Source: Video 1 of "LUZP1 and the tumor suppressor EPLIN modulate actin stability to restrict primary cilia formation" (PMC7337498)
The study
The authors work on the human protein LUZP1, picked up in their earlier proximity-labelling survey of proteins around the centrosome and cilium. In cultured human cells they ask where it is found, which proteins it associates with, and whether it has a role in primary cilium formation.

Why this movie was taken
It is part of the basic description of the protein, a live-cell companion to stainings of fixed cells. The cells are hTERT-RPE-1 (human retinal pigmented epithelium) stably expressing GFP-LUZP1, with no drug or siRNA treatment mentioned. There is one panel and one channel: green is GFP-LUZP1, and no other structure is marked. Widefield DeltaVision microscope, 40x oil objective, temperature and CO2 controlled; each frame is a deconvolved maximum intensity projection of planes 1 µm apart. One frame every 5 min; the printed clock runs from 0 to 600 min. No scale bar is visible in the first and last frames. White arrowheads, an arrow and text labels were added by the authors.

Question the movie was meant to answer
Where is GFP-LUZP1 in living cells, and does its distribution change over time as cells go through the cell cycle?

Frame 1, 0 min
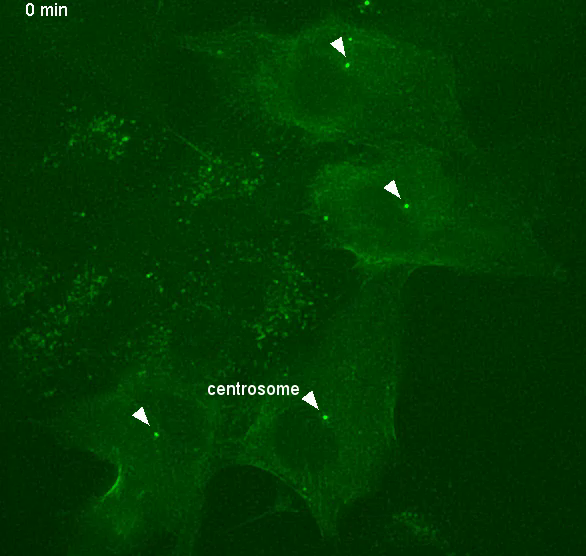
These RPE-1 cells appear to be in interphase, with GFP-LUZP1 concentrated at the centrosome: in four flat, spread cells the protein forms one compact focus, beside a dark nucleus where the nucleus can be made out. The centrosome is a pair of centrioles in a protein matrix that organises microtubules; in quiescent cells the older centriole can template a primary cilium. The pair is probably unresolved here, so one focus does not tell us whether the centrioles have duplicated.

A weaker pool of LUZP1 fills the cytoplasm, is largely excluded from the nucleus, and lies along fine fibres and concave cell margins. In other spread cells such margins carry contractile actin bundles, so this pool is probably on actin, although actin is unmarked.

Neighbouring cells show almost no diffuse signal, only clusters of granules. They probably express little of the transgene, and the granules may be autofluorescent lysosomes rather than LUZP1. A few unmarked bright spots also remain unidentified.

Normally the centrosome duplicates once per cycle, and the two copies become spindle poles at mitosis while actin is rebuilt into a rounded cortex and then a cleavage ring. The movie tests whether LUZP1 stays with these structures through division; no cell is rounded up yet.

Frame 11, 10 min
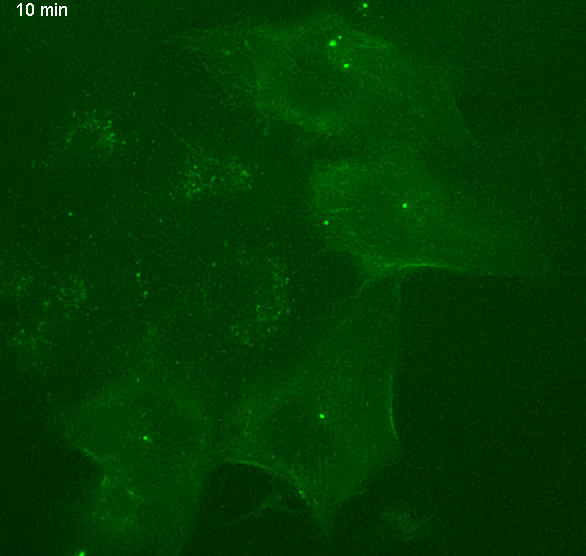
The labelled cells stay in interphase, and LUZP1 remains concentrated at a single centrosomal focus in each of the four, with no splitting or rounding up. Ten minutes is a small part of a cell cycle of roughly a day, so this persistence is expected.

The weaker pool changes more. LUZP1 fades along the lower-left cell's concave margin as that edge opens out, while it becomes a smoother, sharper line along the free edges of the two cells to its right. These margins are probably under tension, so the change fits remodelling of contractile actin bundles, although a small focus change could contribute.

Granules in the weakly expressing neighbours dim while the centrosomal foci do not. That fits bleaching of autofluorescent lysosomes, but focus or deconvolution could also explain it. The uppermost cell shows an extra bright spot near its centrosome; the arrowhead covered that place earlier, so it need not be new, nor a second centrosome.

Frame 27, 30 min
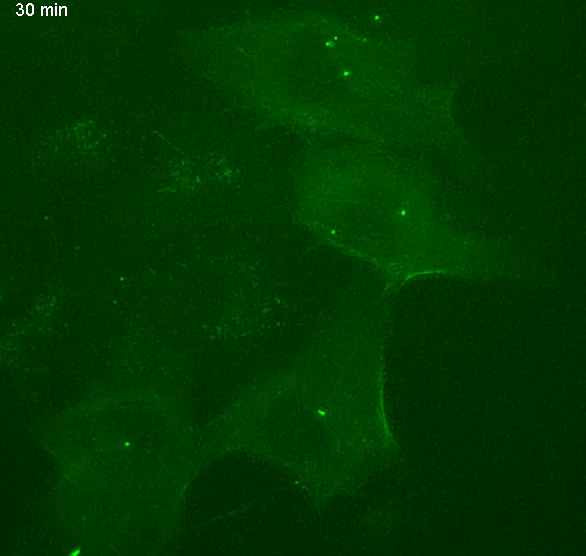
The labelled cells remain in interphase, with LUZP1 still at each cell's centrosome while its margin-associated pool is redistributed over tens of minutes. In the lower-central cell the focus has lengthened into a short bar. This could be two centrioles or centrosomes beginning to resolve, or one pair turning; no separation is clear, so it is not evidence of cell-cycle progress.

LUZP1 strengthens along that cell's outer free edge as the edge draws inward, but fades along the edge facing the gap below. The middle cell gains a line along its lower-left margin, first curved and then straighter, converging on the contact with the cell below. Contractile bundles are probably assembling or tightening at some edges and being dismantled at others as these cells shift.

Interior fibres fade too, and granules dim further, but focus drift may contribute. Opposite changes at two edges of one cell are harder to explain that way.

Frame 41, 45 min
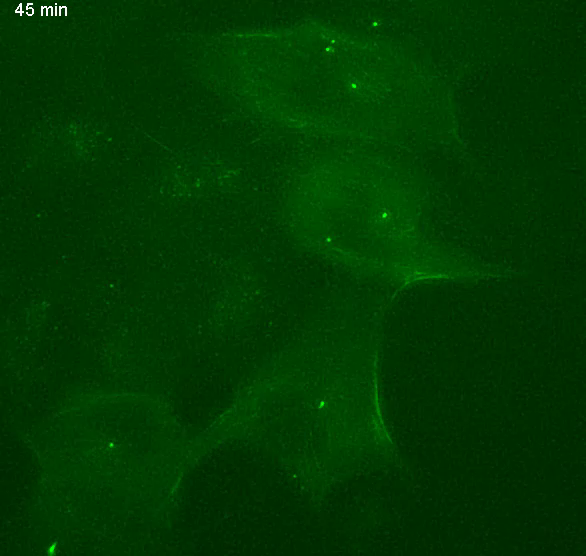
LUZP1 stays at the centrosomes while the cells, still in interphase, keep remodelling their edges. In the lower-central cell the elongated focus shortens, lengthens again and now points in a different direction, without its ends moving apart. That favours a centriole pair turning over separating centrosomes. In the middle cell the centrosome draws closer to the second, unidentified spot, so nothing here looks like the spreading of spindle poles.

The margin pool redistributes again. LUZP1 builds up as a straight line along the uppermost cell's upper edge and returns to the edges of the two lower cells facing the gap. It thins along the middle cell's lower-left margin, but remains along that cell's lower edge and narrowing tail. Short-lived enrichment at concave or stretched edges fits contractile actin bundles forming and dissolving as tension shifts, though actin remains unmarked. Losses and gains within one frame argue against bleaching as the main cause.

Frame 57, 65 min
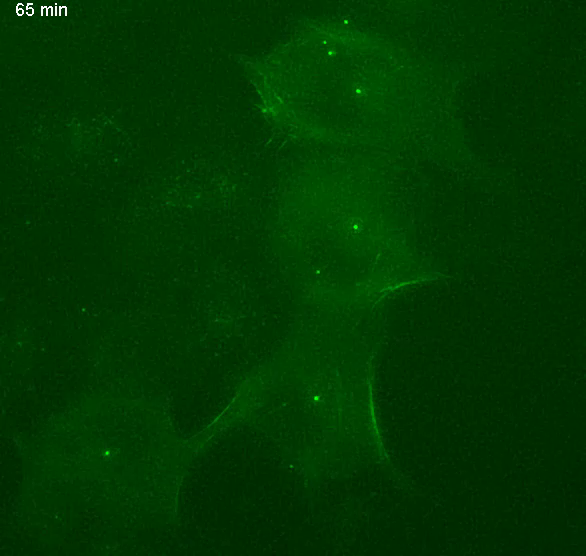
The uppermost cell is withdrawing one end, and LUZP1 gathers into short fibres at the retreating margin while its centrosomal focus persists. The line on this cell's upper edge breaks up by about 55 min. Retraction then quickens, and over the next 10 min LUZP1 becomes brighter in streaks and spots converging on the shortened end. Contracting actin bundles probably pull there on remaining adhesions. The short spikes pointing outward could be retraction fibres or bundle ends at adhesions; neither is marked.

The middle cell's tail shortens too, and its LUZP1 line swings from nearly straight along the tail to oblique, as expected if the bundle moves with the margin it tensions. Its centrosome and the second spot both shift without a clear net change in spacing, so their earlier approach did not continue.

The lower-central cell's elongated focus becomes compact again, supporting a turning or tilting centriole pair over separation. No labelled cell has entered mitosis: these shape changes are local, not whole-cell rounding.

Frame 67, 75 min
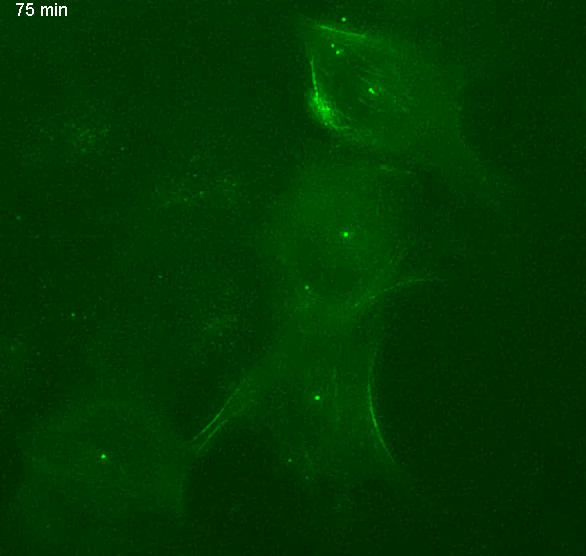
The uppermost cell pulls in its retreating end, and LUZP1 condenses there into a dense tangle of short fibres. At 70 min, streaks still fan outward from that end toward its former position; by 75 min they are gone and the end is blunt. Remaining adhesions probably let go, allowing contractile actin bundles to recoil and pile up. Thickening of the cell there would also brighten the signal, so it need not mean fresh recruitment of LUZP1. Sharp lines along the adjacent left and upper edges suggest bundles under tension, the upper one newly rebuilt by 75 min.

The cell's opposite, lower-right end reaches farther out, so this looks like rear retraction during a shift of the cell rather than mitotic rounding. Its centrosome moves slightly the same way and appears as a short, uneven bar among faint fibres, too close together to call separated.

The middle cell's LUZP1 line fades and curves more deeply, while its centrosome and second spot move together, still without spreading decisively.

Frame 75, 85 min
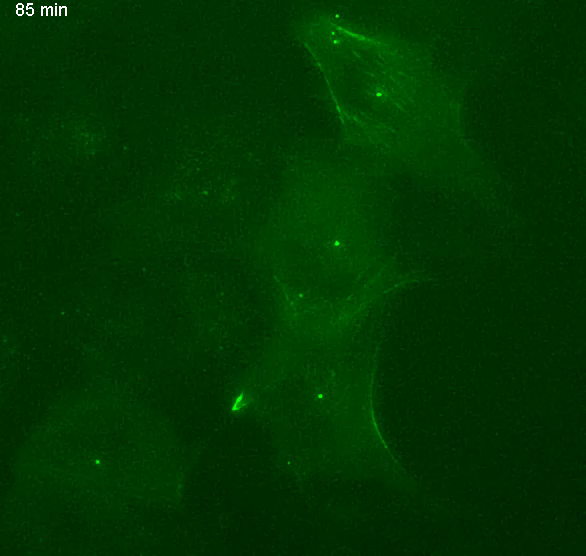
The arm between the lower-central and lower-left cells lets go and recoils toward the lower-central cell, and LUZP1 collapses with it. At 80 min paired LUZP1 lines still span the arm. By 85 min they are gone, leaving a very bright, short, V-shaped clump at a blunt edge. Adhesion at the far end probably failed under contractile tension, so the bundles shortened and piled up within 5 min. Compaction and local thickening could explain the brightness without new recruitment. This second case strengthens the recoil reading of the uppermost cell.

In that cell the dense tangle is gone by 80 min. A straight LUZP1 line replaces it along the left edge, joined by slanting inner fibres, so the pile-up was short-lived; bundles probably respread and came back under tension as the cell settled on new anchors.

LUZP1 stays at every centrosome. The uppermost cell's bar becomes compact again, weakening any case for separation, and the middle cell's centrosome and second spot keep moving together. No cell is rounding for mitosis.

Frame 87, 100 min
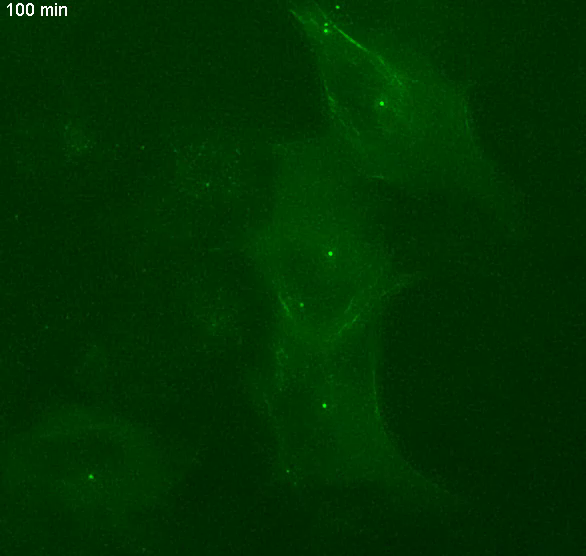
The lower-central cell absorbs its recoiled arm, and the LUZP1 clump disperses as quickly as it formed. By 90 min only a small forked remnant is left, by 95 min the end is a faint, ragged edge, and by 100 min that edge has drawn in to the cell's flank. LUZP1 at its centrosome stays bright, so bleaching is an unlikely cause. The compacted bundles probably disassembled or respread once tension was gone. LUZP1 along its opposite free edge also thins, while a lower corner reaches outward.

The uppermost cell re-extends the end it had pulled in: its tip and the nearby unidentified spots move away from the centrosome. The upper LUZP1 line lengthens with it, whereas the left line holds until 95 min, then breaks into short fibres. Bundles are probably realigning along the renewed stretch.

The lower-left cell draws back from the gap into a smaller oval but still looks flat. Each centrosomal focus remains single, with no sign of mitosis.

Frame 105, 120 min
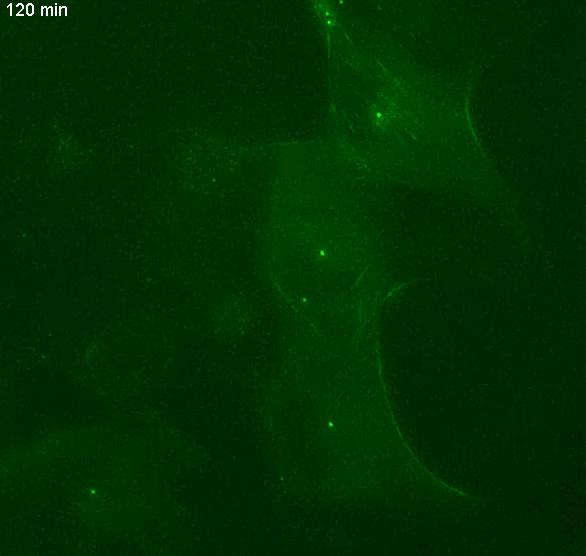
The lower-central cell stretches toward its outreaching lower corner and builds a LUZP1 cable along the free edge. A faint, partial line at 100 min sharpens by 105 min and by 110 min runs as a smooth concave arc to the corner, where it holds. Such arcs typically form where contractile actin spans two adhesions, so tension between new anchors probably assembled this one. The centrosome moves the same way, away from the middle cell.

The middle cell's converging lower margins sharpen into a V at 105 min, then break up by 115 min, while LUZP1 gathers at its outer shoulder. The uppermost cell swaps its upper line for short parallel fibres, which later fade as a curved line strengthens along its opposite free edge. Fine signal now surrounds its centrosome; this could be nearby LUZP1 particles or blur.

The lower-left cell spreads again, so its earlier shrinkage was not mitotic rounding. Every centrosomal focus remains single.

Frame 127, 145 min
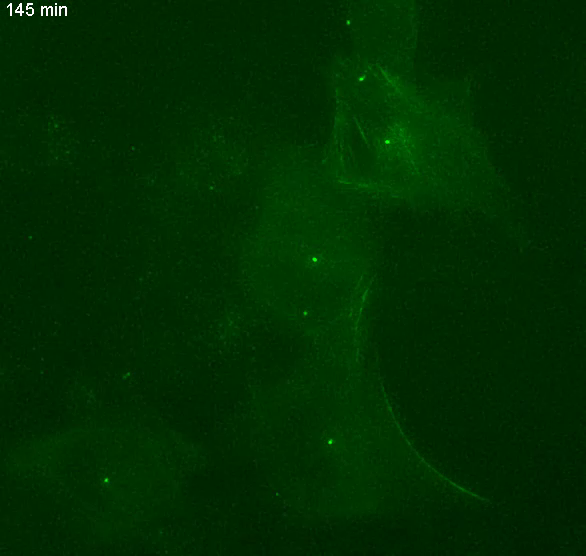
The uppermost cell loses its re-extended end again, and LUZP1 repeats the earlier collapse-and-dispersal sequence. Streaks at the tip sharpen at 130 min, recoil into a dense clump by 135 min and mostly disperse by 140 min, leaving a discrete spot. Adhesion probably failed under contractile tension once more. The centrosome shifts away from the withdrawing end. LUZP1 then strengthens along the left and lower edges while the opposite free-edge line fades, suggesting that the cell rebuilds its bundles around new anchors.

The spot that travelled with the tip now lies inside this cell's blunt end, while another stays near diffuse signal above it, probably a fifth labelled cell. Neither spot can be assigned to a centrosome.

The middle cell's outer shoulder spike withdraws by 135 min, and LUZP1 gathers into a bundle along the adjoining margin. Below, the lower-central cell's arc persists as its corner advances, but loses its upper stretch. Each centrosomal focus remains single, without mitotic rounding.

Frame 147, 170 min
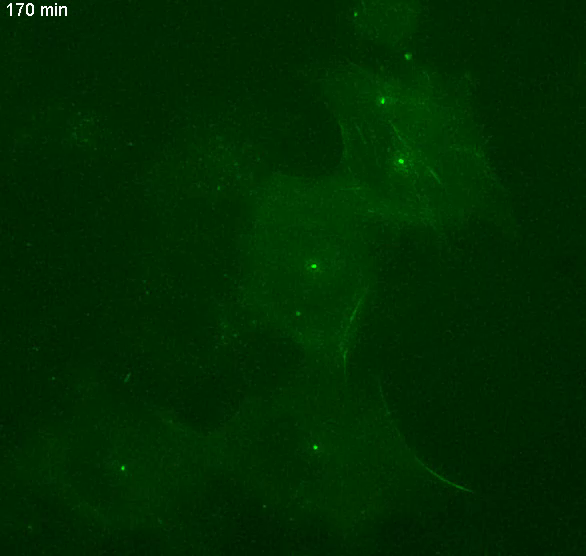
The lower-left and lower-central cells close the gap opened by the recoil at 85 min: the lower-left cell spreads toward its neighbour, and by 165-170 min their weak LUZP1 signals meet beneath one concave margin. Their centrosomes move toward each other. The lower-central cell's far corner draws back and its arc fades at its upper end, suggesting that tension shifts away from that anchor.

The uppermost cell dismantles margin bundles while building internal ones. LUZP1's lower-edge line tilts and shortens, then breaks up by 165 min; the left line weakens later. A straight fibre appears beside the centrosome by 160 min and is fragmented by 170 min.

This cell's second spot intermittently resolves into two dots, notably at 160 min, so it may be a centriole pair, perhaps belonging to an overlapping cell. Finer signal surrounds two centrosomes, possibly LUZP1 particles or deconvolution rings.

The fifth cell has a smooth edge and no visible nuclear shadow. By 170 min its lower end has rounded off, and a bright LUZP1 spot, absent 5 min before, sits just beyond it. A closed cleavage furrow or material left by a retracting edge could give this. No furrow band was seen and most of the cell is outside the field, so one frame cannot decide.

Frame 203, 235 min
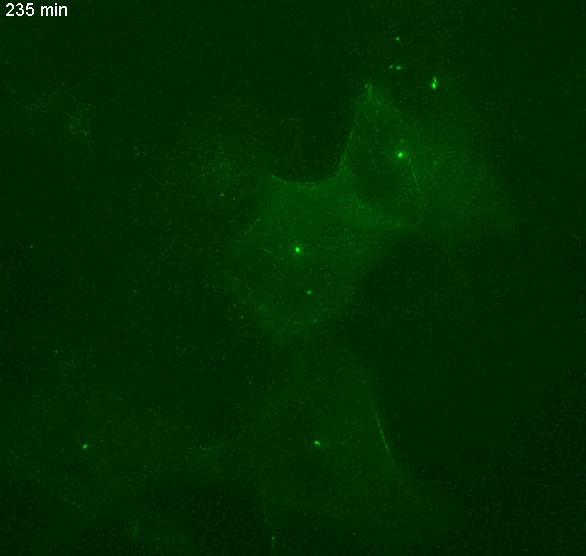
The uppermost cell goes through a third cycle of extension, failed anchorage and recoil, and LUZP1 again follows its contractile edge. A faint arm reaches out by 200-210 min; by 225 min it has collapsed into a bright clump, which mostly disperses by 235 min, leaving a small forked tip. Adhesion is probably the weak link. The paired spot stays outside the withdrawn end, so this cell's centrosome is the other focus; the pair more likely belongs to a weakly labelled neighbour.

The fifth cell has probably divided. The spot that appeared beside it at 170 min grows about sevenfold in total signal by 180-185 min, stays bright while the diffuse signal around it fades, and is narrowing by 230-235 min. Material shed by a retracting edge would more likely fade, as the recoil clumps do within 5-10 min. A midbody fits better, although no furrow was seen and the daughters are too faint to outline.

The middle cell retracts its tail by 190 min. Its LUZP1 line shortens there and later fades, while a concave line builds on the opposite margin, suggesting a shift of tension. The lower-central cell's arc fades as its far corner recedes, then partly re-forms nearer the cell.

The lower-left centrosome moves away from its neighbour, reversing its approach. It resolves into two dots from 205 to about 225 min, then closes up again by 235 min: a loosely tethered centriole or centrosome pair rather than lasting separation.

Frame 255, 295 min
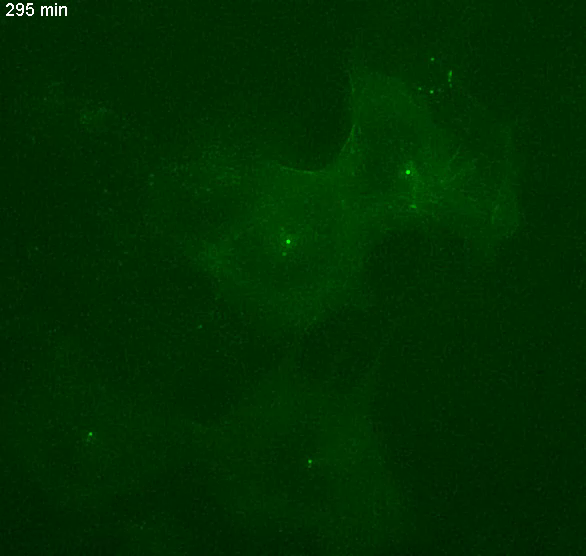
The uppermost cell anchors more successfully this time: its forked tip broadens into a lobe by 265-275 min and holds, while the opposite end spreads into a wide fan. LUZP1 first builds parallel fibres along the lower margin joining it to the middle cell, strongest at 265 min. These fade by 295 min as finer fibres fan out beyond the centrosome. Contractile load probably moves from that bridge to the newly spread side.

The lower-central cell's centrosomal LUZP1 starts to fall. Its focus is steady to about 270 min, then loses roughly a third of its signal by 295-300 min, still as a single focus. The other three centrosomes hold their level, which argues against bleaching or a general loss of focus. This may be LUZP1 leaving the centrosome, though a local tilt is possible. The cell also loses its LUZP1 arc by about 275 min as that edge draws in.

The middle cell's second spot closes on its centrosome, from about half its starting distance to less than a fifth. This continues a slower, uneven approach over the previous hours. The spot could be a roaming centriole or a LUZP1-containing particle carried along microtubules; neither is established, but the approach is opposite to spindle-pole separation.

The fifth cell's probable midbody dims and lengthens into a thin rod. No cell rounds for mitosis.

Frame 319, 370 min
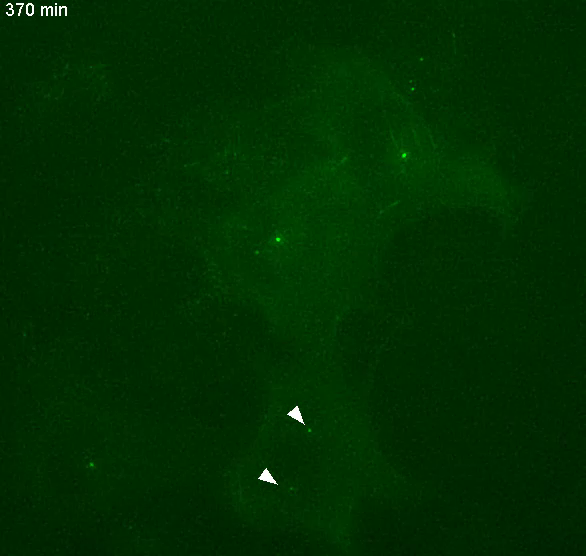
The lower-central cell now separates its centrosomes, the first convincing sign of preparation for division. Its LUZP1 focus has a small extension at 320 min and a faint partner close by at 340 min. The gap then widens more than fourfold in 25 min, and by 365-370 min the two foci sit on either side of the dark, probably nuclear region, where the authors mark both. Microtubule motors probably push the duplicated pair apart, as in late G2 or prophase. The cell narrows but still looks flat, so mitosis is not established.

LUZP1 at this centrosome had already dropped to about half its earlier level by 335 min, while it was still one focus. Sharing between two centrosomes therefore cannot explain all of the loss. The foci of the two upper cells and, for most of this time, the lower-left cell stay bright, so bleaching or a general focus change is unlikely. True loss fits fixed RPE-1 cells, where endogenous LUZP1 is reduced at the centrosome in G2/M [PMC7363444].

Between this cell and the middle one, a concave LUZP1 line sharpens by 320 min and fades by 370 min. The uppermost cell exchanges margin lines for parallel fibres near its centrosome. The middle cell's second spot almost touches its centrosome, then moves away, so its approach was not a lasting reunion.

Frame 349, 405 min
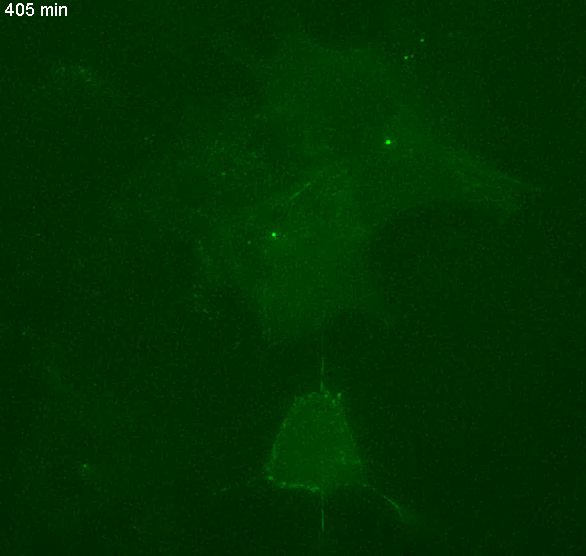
The lower-central cell enters mitosis, and its LUZP1 shifts from centrosomes to the cell edge. At 375 min its two faint foci lie over the dark nucleus, at about a quarter of their earlier projected spacing; the pair may have tilted with one above the other, rather than rejoined. By 380 min the nuclear shadow is filled, probably because nuclear-envelope breakdown let cytoplasmic LUZP1 in, and no clear focus remains.

Mitotic rounding follows: the cell peels away from the middle cell by 390 min and is compact by 400 min. LUZP1 marks thin strands left behind, probably actin-rich retraction fibres holding old adhesions, and gathers in patches along the margin, as expected if it follows actin into the contractile cortex.

The foci had been weakening for about 100 min, so LUZP1 probably leaves the centrosomes as the cell approaches and enters mitosis, although thickening and brighter cytoplasm could hide weak foci. Bright foci persisting in the two upper cells argue against bleaching. No spindle or cleavage ring is visible.

The lower-left cell, still flat, now loses centrosomal LUZP1 too: its sharp single focus drops to about half between 370 and 400 min. The lower-central cell passed through such a fall before its centrosomes separated, so this cell may be following it, although a local focus change is possible.

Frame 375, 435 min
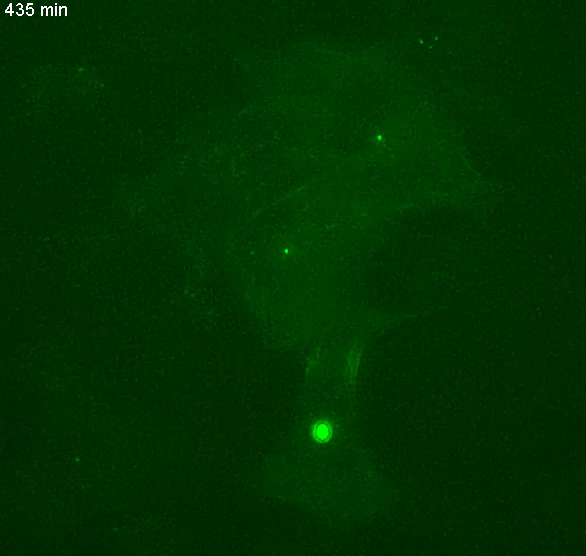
The mitotic cell divides, and its LUZP1 moves from the cortex into the cleavage furrow and then the midbody. At 405 min LUZP1 lies in patches around the margin; by 410 min those are gone and it forms a streaky band across the waist, where an actomyosin ring would be constricting. By 415 min the furrow has closed to a bright spot between two daughters, which the authors mark as the midbody. The furrow appears about 30 min after the probable nuclear-envelope breakdown.

Ring compaction could explain the first brightening, but the spot keeps enlarging to 435 min, suggesting continued LUZP1 accumulation. Its core saturates the display and focus may contribute; the surrounding rings are probably deconvolution artefacts. Abscission is not visible.

The daughters respread from 420 min: the upper reaches the middle cell, with LUZP1 in paired side bundles, probably actin under renewed tension, while the lower flattens. Transient puncta in the lower daughter cannot be assigned to centrosomes, so neither daughter yet shows clear centrosomal LUZP1.

The lower-left cell probably begins to separate its own centrosomes. A very faint second focus appears beside the weakened one at about 405-410 min, and their spacing roughly triples by 435 min. This repeats the lower-central cell's order: LUZP1 falls first, then the centrosomes part.

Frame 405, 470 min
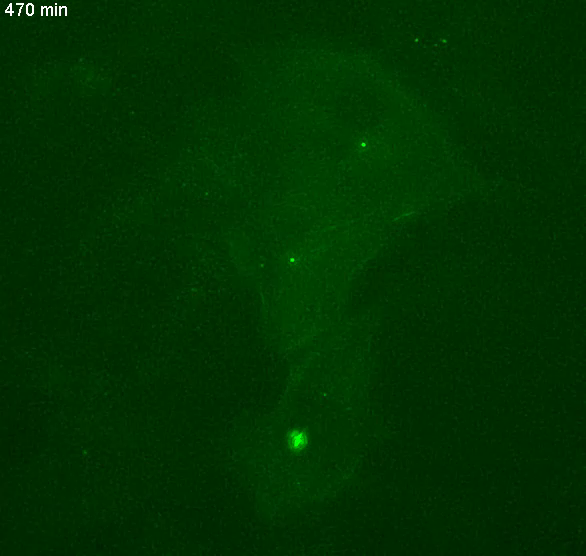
The daughters keep flattening while LUZP1 stays at the midbody between them and probably begins to return to one centrosome. From about 440 min the upper daughter carries a small LUZP1 focus beyond the bridge; it persists to 470 min, unlike the earlier transient puncta, and slowly strengthens. It remains much weaker than the centrosomes of the two upper cells, as expected if the protein re-accumulates gradually after mitosis, though a particle is possible. The lower daughter has only a faint, intermittent dot.

Midbody LUZP1 stops brightening: its intense area falls by about half between 435 and 470 min and is uneven and lobed by 465-470 min. The midbody may be remodelling or losing LUZP1, but tilt or focus could contribute, and abscission cannot be judged.

In the lower-left cell the faint partner focus moves farther from the main one until about 455 min, then can no longer be followed. The main focus keeps only about a third of its level at 340-360 min. With LUZP1 falling and the pair parting, this cell is probably in late G2, although it is still flat.

The upper daughter's paired side bundles thin, the right one fading first, as the cell broadens, suggesting that tension is redistributed. The middle cell withdraws its long right-hand extension and narrows, yet its centrosomal LUZP1 stays bright.

